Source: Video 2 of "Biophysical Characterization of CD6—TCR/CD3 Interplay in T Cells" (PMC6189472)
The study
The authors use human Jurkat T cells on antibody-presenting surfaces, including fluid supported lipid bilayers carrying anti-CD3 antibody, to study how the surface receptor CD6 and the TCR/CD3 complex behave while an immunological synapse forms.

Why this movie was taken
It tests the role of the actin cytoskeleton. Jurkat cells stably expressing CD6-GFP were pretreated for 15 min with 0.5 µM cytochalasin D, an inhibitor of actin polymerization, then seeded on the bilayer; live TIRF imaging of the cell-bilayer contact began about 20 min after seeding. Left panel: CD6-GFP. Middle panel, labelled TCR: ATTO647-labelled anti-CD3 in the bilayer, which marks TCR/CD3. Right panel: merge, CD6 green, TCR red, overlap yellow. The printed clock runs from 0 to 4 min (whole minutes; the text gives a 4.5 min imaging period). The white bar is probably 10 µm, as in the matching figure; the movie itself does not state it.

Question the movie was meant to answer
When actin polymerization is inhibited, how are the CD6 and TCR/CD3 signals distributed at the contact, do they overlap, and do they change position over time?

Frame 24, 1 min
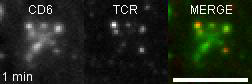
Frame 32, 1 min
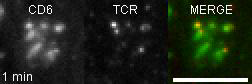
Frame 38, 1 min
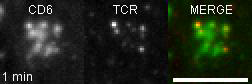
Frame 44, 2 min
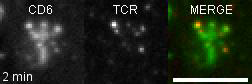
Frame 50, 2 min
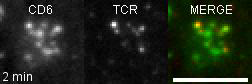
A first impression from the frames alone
One TCR cluster flips from TCR-rich to CD6-rich after repeated contact with the mobile CD6 pool. Seen: the side punctum is bright in anti-CD3 and weak in CD6 through about frame 49. The mobile CD6 bar touches it around frames 50-51, and again around 59-63. Afterwards CD6 stays compact and brighter there (68-83) while anti-CD3 has fallen, before the far-red focus is lost near frame 88. Opposite changes in the two channels argue against simple membrane lifting, and a stronger far-red loss here than at the brightest cluster argues against uniform bleaching. Inference: the visiting pool may deliver CD6 that is retained, while receptor or antibody leaves by uptake, dissociation or stripping of antibody from the bilayer. The order of events is suggestive only, and this is one cluster.

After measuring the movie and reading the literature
One receptor spot slowly swaps its two colours
In one drug-treated T cell, a fixed contact spot slowly lost its anti-CD3 antibody signal while its CD6 signal rose and partly fell back, and although all four touches by the mobile CD6 pool coincided with this change, so did most of the moments in between, so the touches cannot be shown to cause it.

What cannot be shown comes first. This is one punctum in one cytochalasin D-treated cell, with only the antibody labelled. Whether receptor left, and why, is untested.

In this cell anti-CD3 sits in a few fixed puncta while a mobile CD6-rich patch wanders among them. The first reader proposed that one side punctum flips from TCR-rich to CD6-rich because that patch visits it.

The colour change is real. At a site that neither moves nor blurs until about frame 86, anti-CD3 falls to 0.37 of its start. CD6 sinks over the first two minutes, recovers, overshoots for about 20 seconds and partly falls back, ending 1.39 times its start. The CD6-to-TCR ratio rises 3.6-fold, the most of six on-cell puncta; one other rises 2.7-fold and four rise 1.1 to 1.7-fold.

The touches are ambiguous. All four contact peaks at this punctum coincide with CD6 going up and anti-CD3 going down, and against all time shifts that alignment has P 0.02. But 26 of 33 frames in the same stretch show the same pattern, and four random moments there do as well with P 0.18. At the other five puncta 4 of 15 contacts fit. Contact does not track either channel at any lag, the anti-CD3 decline bends somewhere between frames 28 and 56, an early touch at frames 32-43 found CD6 at its lowest, and the main CD6 climb came as contact waned. Contact therefore coincides with a slow drift, and a causal role is not shown.

Uniform bleaching cannot explain the anti-CD3 loss: once clipped pixels are removed, the brightest cluster keeps all its signal (1.06). Random loss of a few labelled antibodies is compatible only if each is worth about 18-24 grey units, as the single drops of two off-cell spots suggest; smaller units fail. I favour random, cluster-specific loss of label plus an independent CD6 fluctuation (about 55%), with true TCR or antibody departure next (25%) and contact-driven exchange behind (12%).

The source paper draws its kymograph line through this punctum: the line fades in anti-CD3, brightens in CD6 and turns from orange to green. The authors used it to show stable positions and did not discuss intensity. Untreated cells in Fig 3 and Fig S3 are analysed only for central overlap. TCR shedding onto bilayers or targets is known. What remains is a small, already plotted observation: CD6 can persist at a site whose anti-CD3 signal has mostly gone, seen strongly at one of six puncta in one cell.

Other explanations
1. Genuine TCR/antibody departure (uptake, shedding, dissociation) independent of CD6 contact: about 25%. For: excess loss at constant width while topL is stable. Against: only the antibody is labelled, so not separable from bleaching.
2. Contact-driven CD6 delivery with TCR loss (first reader): about 12%. For: 4 of 4 contacts, all-shift P 0.02; CD6 steps at 53 and 59, TCR steps at 51 and 59. Against: 26 of 33 frames in the same window fit as well, P 0.18; early contact at 32-43 and lag tests negative; CD6 not fully retained.
3. Membrane approach in the evanescent field: about 5% alone. It could lift CD6 but not lower bilayer-bound antibody.
4. Defocus or display scaling: about 3% before 86 (constant width); defocus explains the drop at 88 in every far-red spot.

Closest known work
Nearest: PMC6189472 (opened), the source; it plots this punctum's fade and brightening in Fig 4B without comment, and reports that CD6 is only partly immobilised at anti-CD3 sites. Left as new: only the measured ratio change, 1 punctum strongly and 1 more weakly out of 6, in 1 cell.
PMC6748831 (opened, passages): T cell vesicles export TCR onto bilayers and contain some CD6; a TCR-loss route, no cluster-level colour change.
PMC7614748 (opened, passages): engaged TCR is shed in ectosomes by killer T cells; no CD6.
PMC6336795 (opened, passages): microcluster components leave at different rates; adaptors, not CD6.
PMC11127300 (opened, passages): CD6 reaches the synapse without its ligand; fixed conjugates.
Across 8 searches no paper found reports CD6 outlasting TCR at a fixed cluster; only titles and openings were screened.

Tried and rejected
Uniform bleaching: rejected, topL 1.06 with clipped pixels excluded. My first draft called topL unreliable; withdrawn. My first draft said topL2 gained no lasting CD6; corrected: CD6 fell back to about 36 at frames 44-58 right after the sweep, then rose to 61-74 at frames 67-87 with TCR declining. Contact locking: one test favours it (all-shift P 0.02), the local test (P 0.18), lag correlations and step alignment (P 0.41) do not. Defocus, drift, repeated frames before 86: rejected. Video 1 bilayer fell 53 to 43, but settings may differ. A check failed on formatting and was rerun.

